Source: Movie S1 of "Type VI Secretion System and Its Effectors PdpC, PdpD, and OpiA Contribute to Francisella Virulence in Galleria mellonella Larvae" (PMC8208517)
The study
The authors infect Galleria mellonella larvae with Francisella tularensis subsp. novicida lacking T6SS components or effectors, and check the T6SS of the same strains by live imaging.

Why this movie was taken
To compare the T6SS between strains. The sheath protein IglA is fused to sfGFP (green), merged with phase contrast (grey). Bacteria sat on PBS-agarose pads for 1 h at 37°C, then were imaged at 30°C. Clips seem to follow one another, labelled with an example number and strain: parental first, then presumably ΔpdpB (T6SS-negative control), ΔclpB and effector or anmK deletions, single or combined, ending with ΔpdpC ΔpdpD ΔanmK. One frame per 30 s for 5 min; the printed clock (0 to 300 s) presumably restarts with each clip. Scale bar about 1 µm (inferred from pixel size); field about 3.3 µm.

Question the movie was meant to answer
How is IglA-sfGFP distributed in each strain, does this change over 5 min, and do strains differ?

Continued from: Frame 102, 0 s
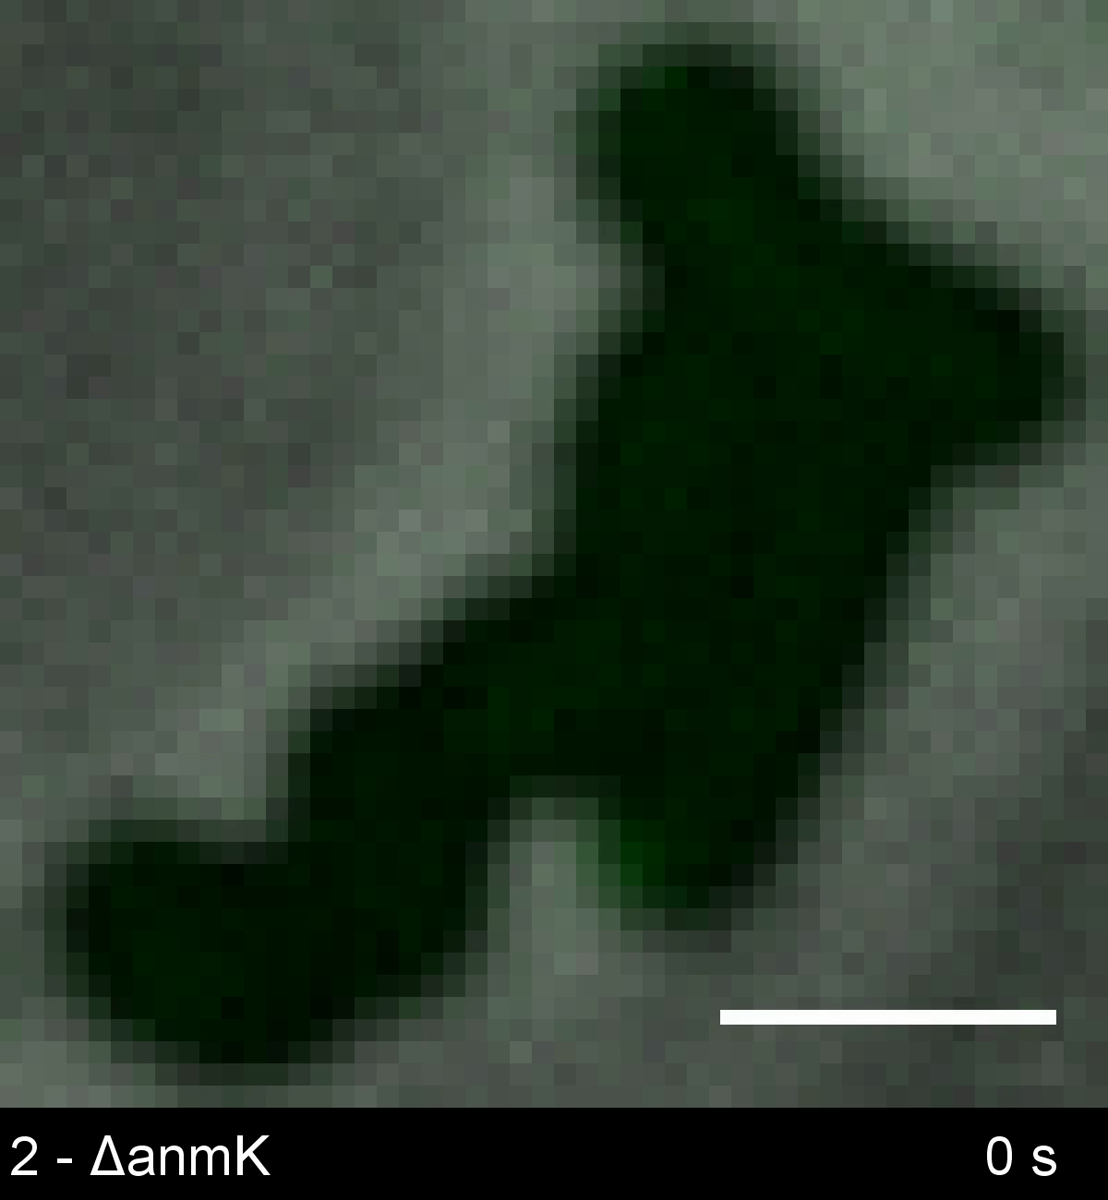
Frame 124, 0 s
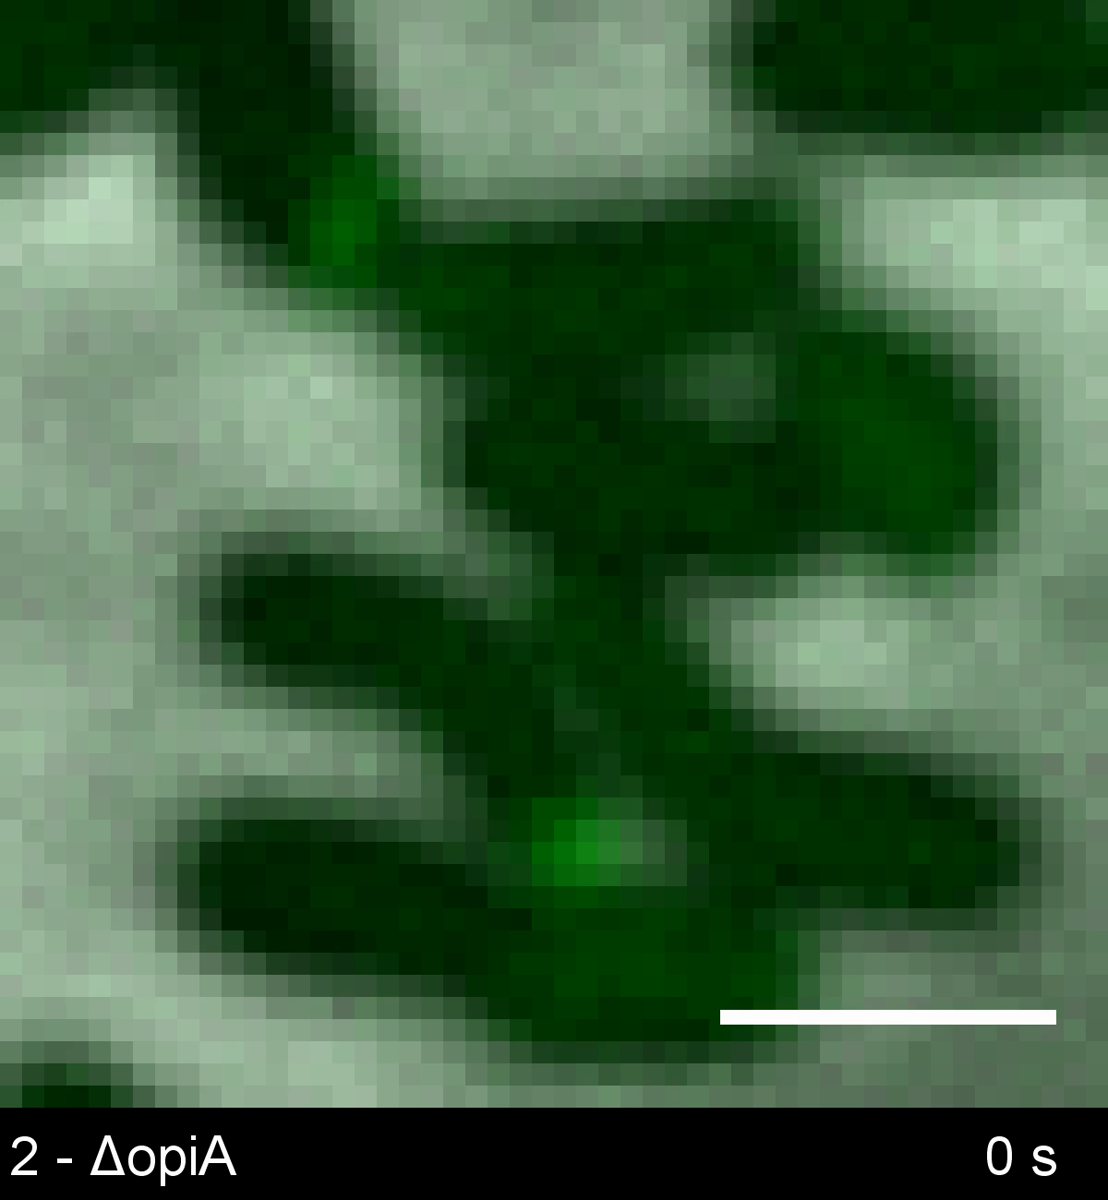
Francisella without AnmK assembles a sheath and apparently fires it. In the second group, the weak polar focus proved to be a beginning sheath: by 120 s IglA had polymerised into an oblique structure nearly 0.5 µm long across that cell end, and by 150 s it was a compact, brighter focus against one side of the pole, as expected after contraction. It had lost about half its excess signal by 300 s, probably early disassembly. Another cell formed a fainter structure from about 120 s that persisted.

Losing OpiA, known from other work as a secreted phosphatidylinositol 3-kinase acting on host membranes, leaves the same sequence. In its first example, one diffuse rod had by 120 s gathered its IglA into a slanted sheath at one pole, emptying its cytosol. By 150 s it was compact and much brighter there, then it dimmed steadily to less than half its excess by 300 s with slight refilling, so recycling had begun. A neighbour, diffuse until about 120 s, started a focus at 150 s and was still extending it at 300 s, by then about 0.7 µm long in a darkened cytosol, so cells start independently and this sheath had not contracted when the clip ended.

The second ΔopiA group begins with polar foci in probably two cells, while others remain diffuse.

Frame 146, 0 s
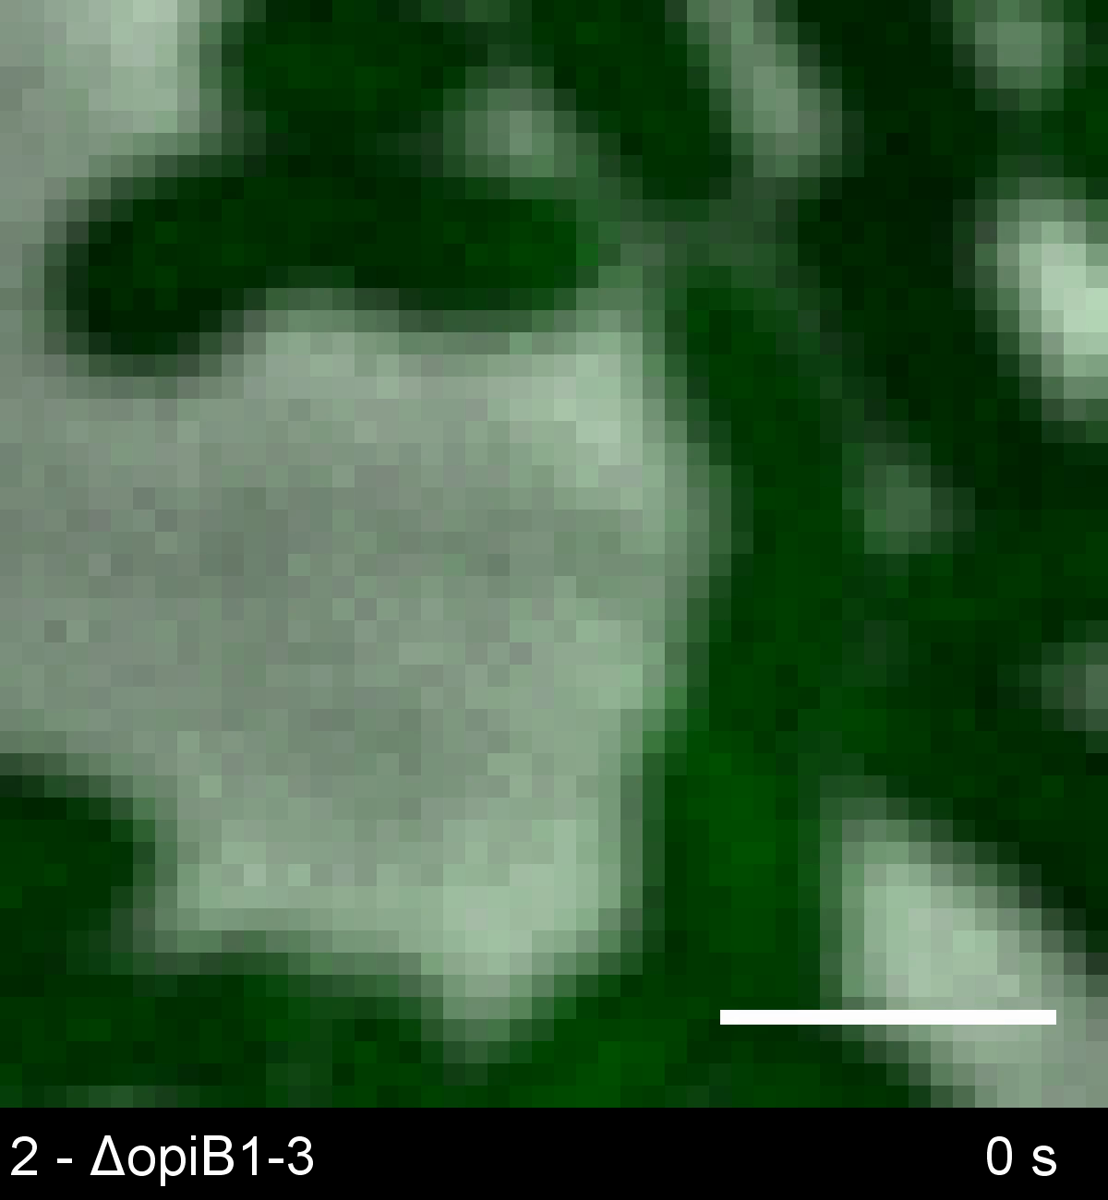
Francisella without OpiA completes the sheath cycle in the second group. The upper cell's focus brightened and rounded up by 30-60 s, then was gone by 120 s as its cytosol refilled, so free IglA was probably released through ClpB; the other initial focus had mostly faded by 60-90 s. A third, mostly diffuse rod began a focus by 90 s and built a sheath about 0.5 µm long near its pole by 150 s, which by 180 s was a compact, brighter focus there, as expected after contraction. That focus had lost more than half its excess signal by 300 s.

Loss of OpiB1-3, proteins known from other work to be secreted by this system (PMC13669386), also spares assembly and apparent firing. In the first example, two rods extended small foci into sheaths about 0.6-0.7 µm long by 120 s. By 150 s both were shorter and brighter, and over the next 60-90 s each rounded up at the end where it began, fitting contraction toward an anchored baseplate. Both were still compact in depleted cytosol at 300 s. A third focus disappeared by about 120-150 s, probably disassembled.

The second ΔopiB1-3 group starts diffuse, with slight enrichment at one end of the long cell, so its IglA is mostly unassembled.

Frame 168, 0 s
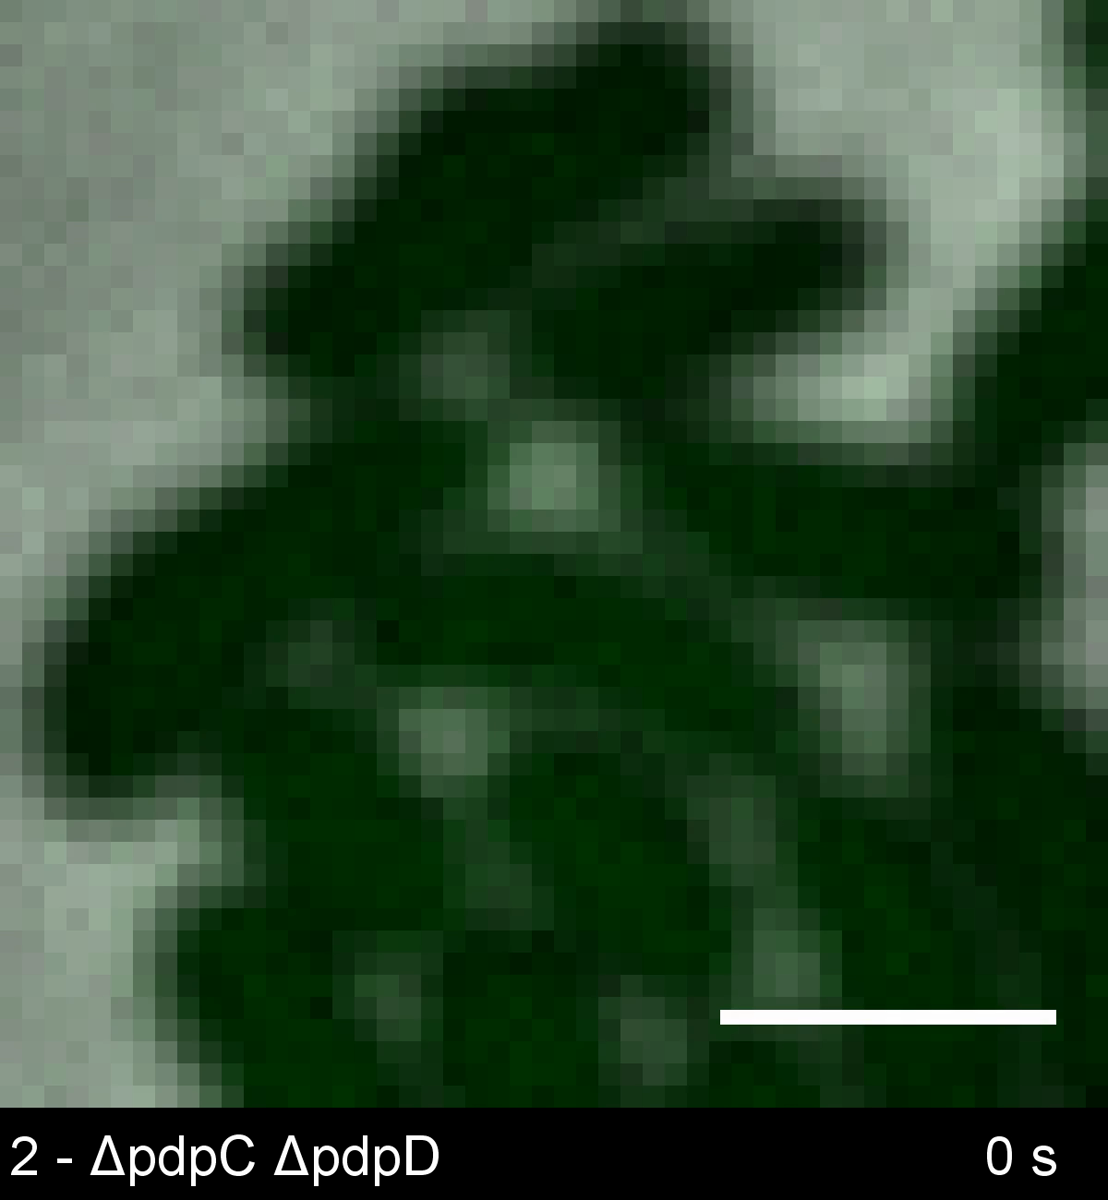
Francisella without OpiB1-3 again assembles and apparently fires sheaths, now in two cells that started with mostly free IglA. The long cell built a sheath in its slightly enriched end that reached about 0.6 µm by 120 s and 0.7 µm by 180 s; by 210 s it was shorter and far brighter. Its upper neighbour built one at the pole opposite its own brighter end, so a mild cytosolic enrichment does not reliably predict the assembly site; this one was compact and brighter at its pole by 180 s. Contraction in each cell thus fell within one 30 s interval, and the two fired at different times. By 300 s both foci had lost more than half their excess signal and the neighbour's cytosol had partly refilled, so disassembly was under way. The far half of the long cell kept its diffuse IglA throughout, perhaps because a division septum separates it.

Losing PdpC and PdpD together does not block assembly or apparent firing either, so the two effectors are not simply covering for each other. In the first example, one rod began a focus at 30-60 s, extended it to about 0.6 µm by 150 s, and held a compact, brighter focus from 180 to 300 s, while its neighbours stayed diffuse. The second group starts evenly dim, with no sheath.

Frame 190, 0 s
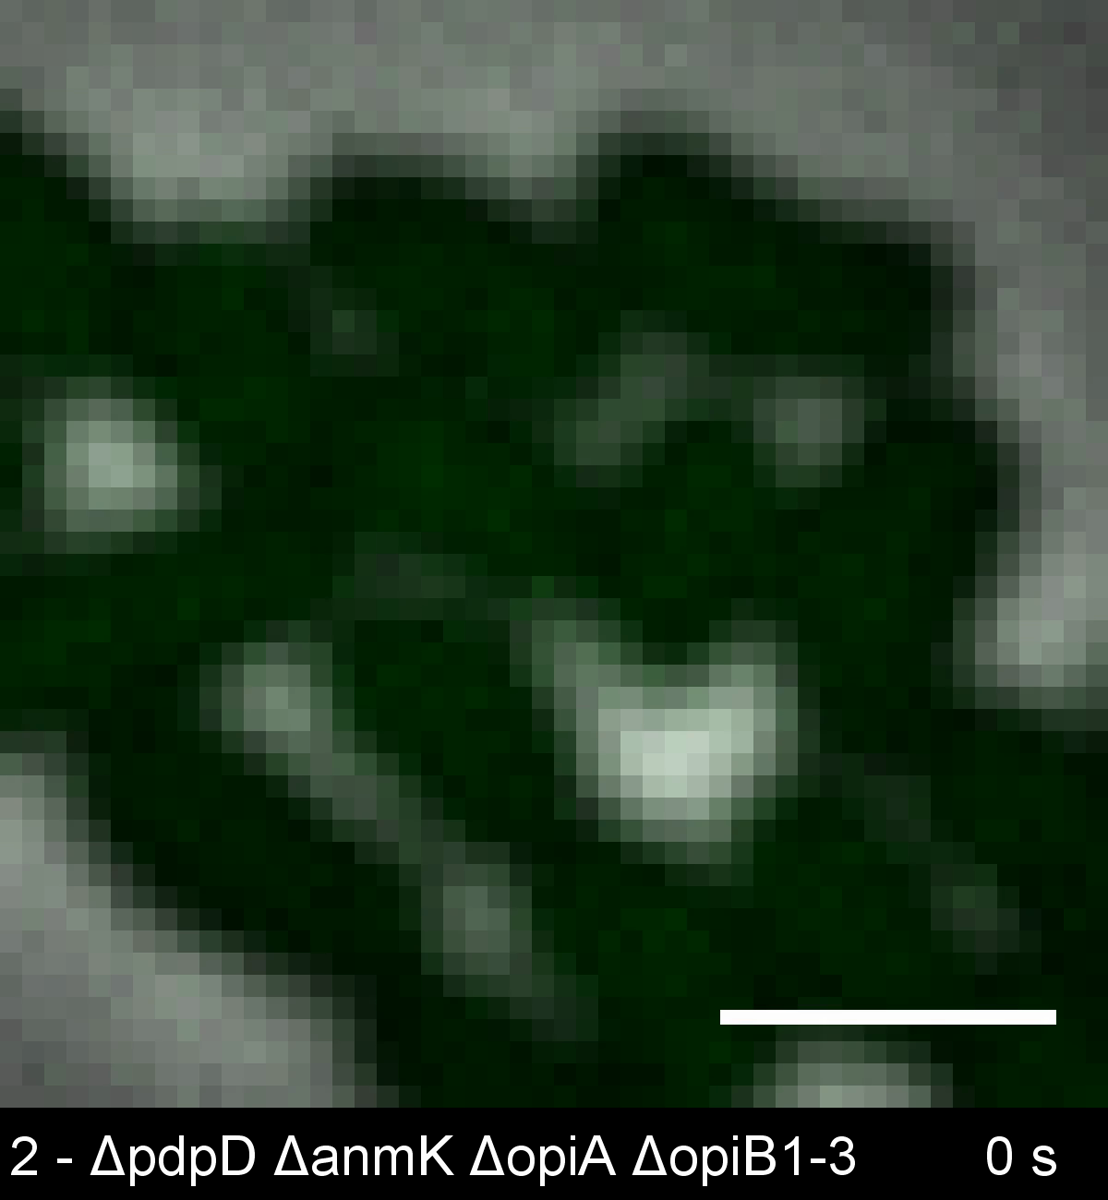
Francisella lacking PdpD, AnmK, OpiA and OpiB1-3 together still appears to run the whole sheath cycle, so these proteins are not covering for one another in building or recycling the machine. In this strain's first example, two cells began with weak foci that grew into short sheaths about 0.55 µm long, the upper one by 60 s and the lower one by 90 s. Each was compact and brighter 30 s later, as expected after contraction; the lower cell's cytosol was almost empty by then. The upper focus then moved against the cell edge and faded, and both foci were gone by 300 s. The lower cell's cytosol had refilled, probably by ClpB-dependent release of IglA. The second group starts diffuse, with no clear sheath.

In the second ΔpdpC ΔpdpD group, one rod nucleated a polar focus at 90 s and extended it inward to about 0.6 µm by 180-210 s, while its far half dimmed. That sheath growth drew on the cell's free IglA. By 240 s the structure was shorter and brighter, and by 300 s a compact focus back at the starting pole, so this double mutant apparently fires here too; no disassembly was seen before the clip ended.

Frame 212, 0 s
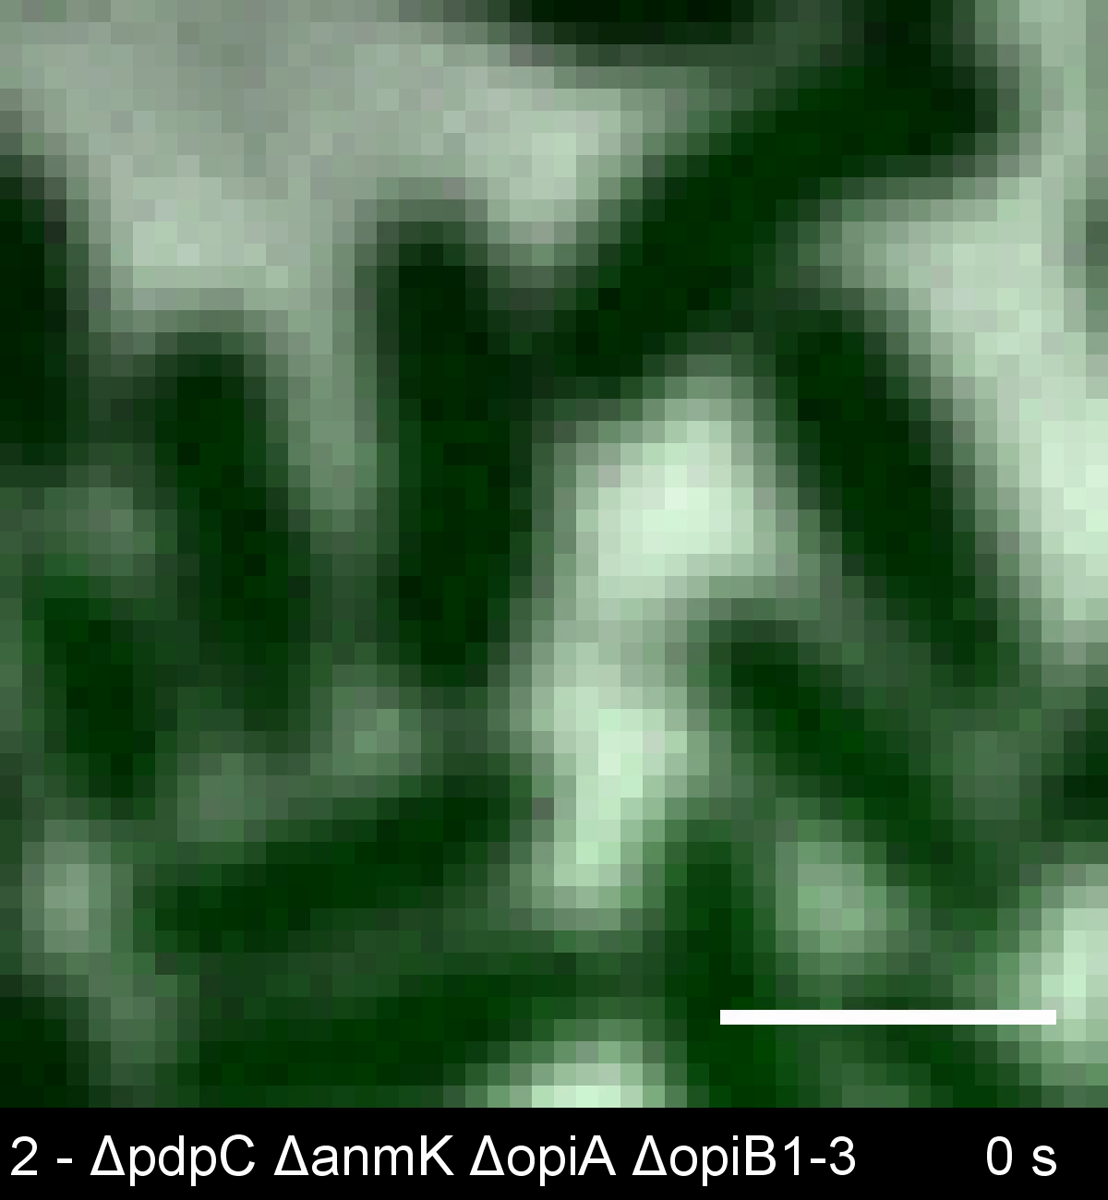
Francisella lacking PdpD, AnmK, OpiA and OpiB1-3 goes through a whole sheath cycle in a cell that began with only free IglA. A faint spot appeared at 60 s, and by 120 s that rod had polymerised IglA into a sheath about 0.5 µm long across its outer end as its cytosol dimmed. By 150 s the IglA was a compact, brighter focus at one end of the former sheath, and by 210 s it sat against the cell edge, as expected for contraction toward an anchored baseplate. It faded from 210 s and was gone by 270 s, with the cytosol back near its starting level. Disassembly thus took about 2 min. Neighbours stayed diffuse.

Replacing the PdpD deletion with loss of PdpC still permits assembly. In this strain's first example, one short rod was evenly diffuse until 150 s, then formed a polar focus by 180 s that brightened through 270-300 s as the rest of the cell darkened. A clearly extended stage was never caught, so whether the bright focus at the end has contracted is unresolved. The second group starts diffuse, with no clear sheath.

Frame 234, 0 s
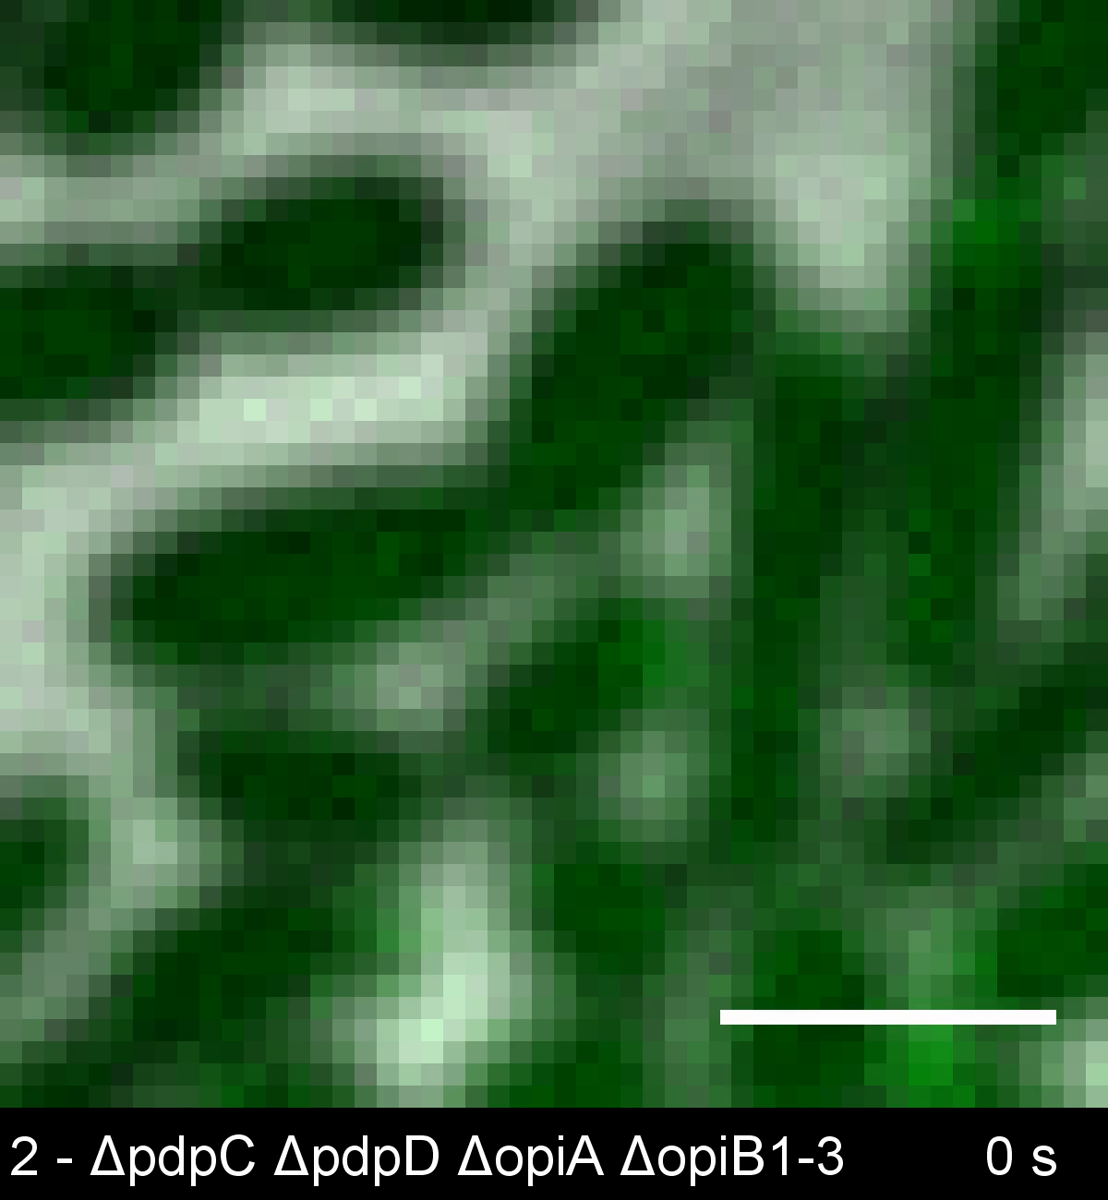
Francisella lacking PdpC, PdpD, OpiA and OpiB1-3 together, leaving only AnmK of the candidate effectors deleted in this series, still builds a sheath and apparently fires it. In this strain's first example, a rod with diffuse IglA nucleated a focus at 60 s and had an elongated structure about 0.5 µm long near one pole by 150 s. At 180 s this was shorter and brighter, with the rest of the cytosol darkened, as expected after contraction, and it was smaller and slightly dimmer by 270-300 s as some IglA returned to the cytosol. Another rod began its own focus at about 210 s and was still brightening at 300 s. A focus in another cell, at the edge of view, faded by 60 s, possibly through disassembly.

In the second ΔpdpC ΔanmK ΔopiA ΔopiB1-3 group, one rod nucleated a faint polar focus at 90-120 s that lengthened to about 0.4 µm by 210 s while its other end darkened, so assembly drew on free IglA. By 240 s the focus was shorter and brighter at the pole, fitting contraction, and it had begun to dim by 300 s.

The new group begins mostly diffuse, with weak IglA enrichment at a few cell ends that may be small beginning sheaths or fading remnants.

